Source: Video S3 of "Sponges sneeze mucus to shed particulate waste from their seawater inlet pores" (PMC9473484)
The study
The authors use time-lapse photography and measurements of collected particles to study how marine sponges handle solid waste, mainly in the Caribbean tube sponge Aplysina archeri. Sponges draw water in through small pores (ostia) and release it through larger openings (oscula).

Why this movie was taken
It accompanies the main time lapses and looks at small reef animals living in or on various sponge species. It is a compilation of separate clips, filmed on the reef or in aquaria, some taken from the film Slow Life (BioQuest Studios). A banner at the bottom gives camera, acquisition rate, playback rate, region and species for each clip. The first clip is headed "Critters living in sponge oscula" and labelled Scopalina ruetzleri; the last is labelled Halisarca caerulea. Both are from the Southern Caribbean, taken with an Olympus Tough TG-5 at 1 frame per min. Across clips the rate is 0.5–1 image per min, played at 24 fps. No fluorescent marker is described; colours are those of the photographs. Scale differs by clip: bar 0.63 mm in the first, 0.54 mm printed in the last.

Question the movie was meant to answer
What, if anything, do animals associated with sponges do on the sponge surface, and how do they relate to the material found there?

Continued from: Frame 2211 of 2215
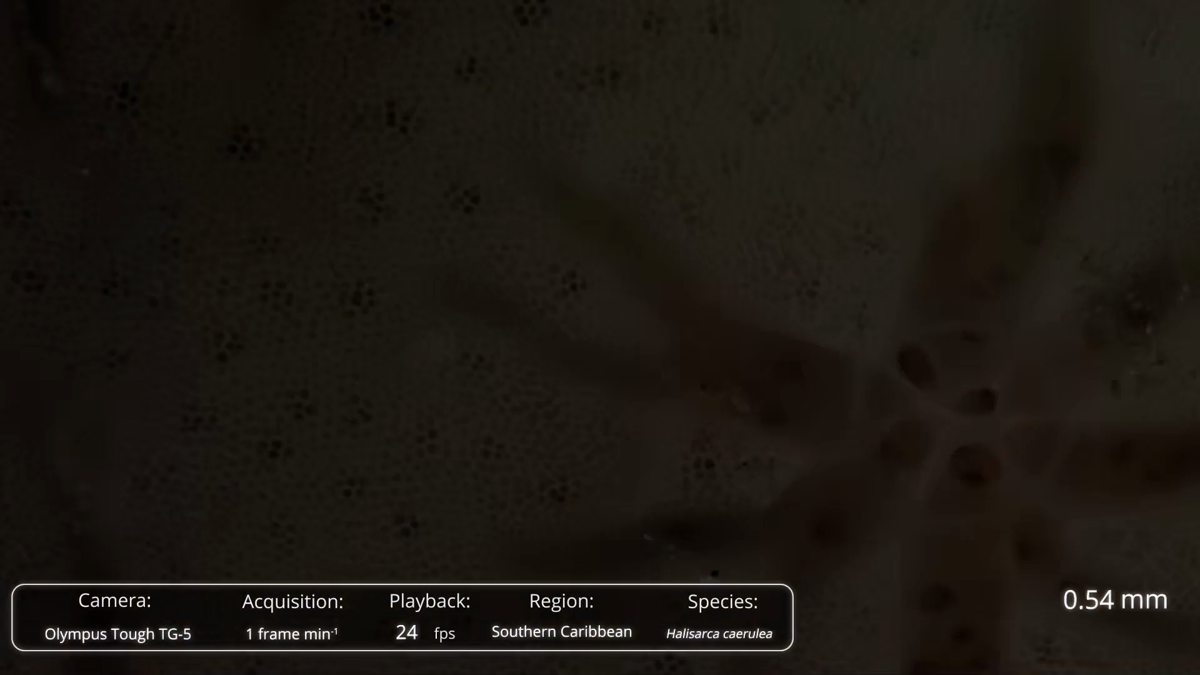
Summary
Sponges pump water through ostia and choanocyte chambers into exhalant canals and oscula. Contractile pinacocytes probably adjust these openings, though flow was never visible. My notes cover frames 1329-2211; the movie has earlier clips.

*Scopalina* inflated its outflow membranes by 1366, held them to 1437, closed most dark spaces between 1437 and 1445, and reopened most by 1460, at about one minute per frame. A whitish body, possibly a resident, came and went inside its largest opening (1345-1425).

*Monanchora* (1497-1767) showed no general closure. In its slowed stretches each photo lasts about eight frames. Streaked tubes (1533-1561, 1710-1741) and a beaded strand (1609-1617) reached from two outflow openings and were gone within minutes; they are probably residents, though flexing chimneys are not excluded. One canal-like band narrowed over about 40 minutes (1637-1677).

*Halisarca* expanded its canals and oscular membranes from 1793 to 1849. A thread-like worm, visible from 1797, roamed over canals and the porous skin between them, reached a particle by 2013, and stayed with it or returned to it as it moved about 0.8 mm toward the osculum and stalled. The sponge contracted around 2140-2152 and reopened by 2184; the worm was back beside the particle at 2181-2205.

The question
The movie answers this partly. The best evidence in these notes is *Halisarca*: the worm found the particle, left it at 2101 and 2136, and came back both times, the second time after a contraction. This supports active interest in material in the outflow, as the authors' scavenging title states. The particle outlasted the clip and ingestion is never resolved. The worm also crossed ostia-bearing skin, so it was not confined to the canals. In *Monanchora*, surface flecks vanished between two photos as a nearby tube withdrew (1553-1557), which suggests sweeping but does not show it. In an earlier clip headed "Marine fauna sweeping detritus from sponge's surface", most white debris disappeared from an unidentified sponge between about 85 and 109 while slender animals or limbs crossed it. That is the most direct sign of surface cleaning, although current or the sponge itself could contribute.

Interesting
1. *Scopalina*'s outflow hollow was still distended while most other dark spaces closed (1445), and it crumpled by 1450. Contraction may push water out through a delayed outlet, perhaps flushing the canals. I am moderately sure of the lag and unsure of its function. Dye or particle tracking with simultaneous osculum imaging would test it.

2. Grains on *Halisarca* crept 0.2-0.5 mm in about 56 nominal minutes past fixed pores (1905-2017), and not all in one direction: one on the outer skin moved away from the osculum while others moved toward the canals. Stretching skin cannot explain this, and one current or gravity would explain it poorly, so mucus streams are likely but unseen. I am confident of the movement, not the cause. Mucus staining, inert beads and tilting the sponge in still water would separate these.

3. The particle moved down an apparently open canal, stalled for about an hour where it widened (by 2129), and was not flushed out by the contraction. Slow near-wall flow could retain detritus and create a feeding patch, or the worm could be holding it; it stayed put when the worm was away, which favours retention. I have low confidence in either. Tracer beads with and without worms would test retention, and isotope-labelled detritus would test feeding.

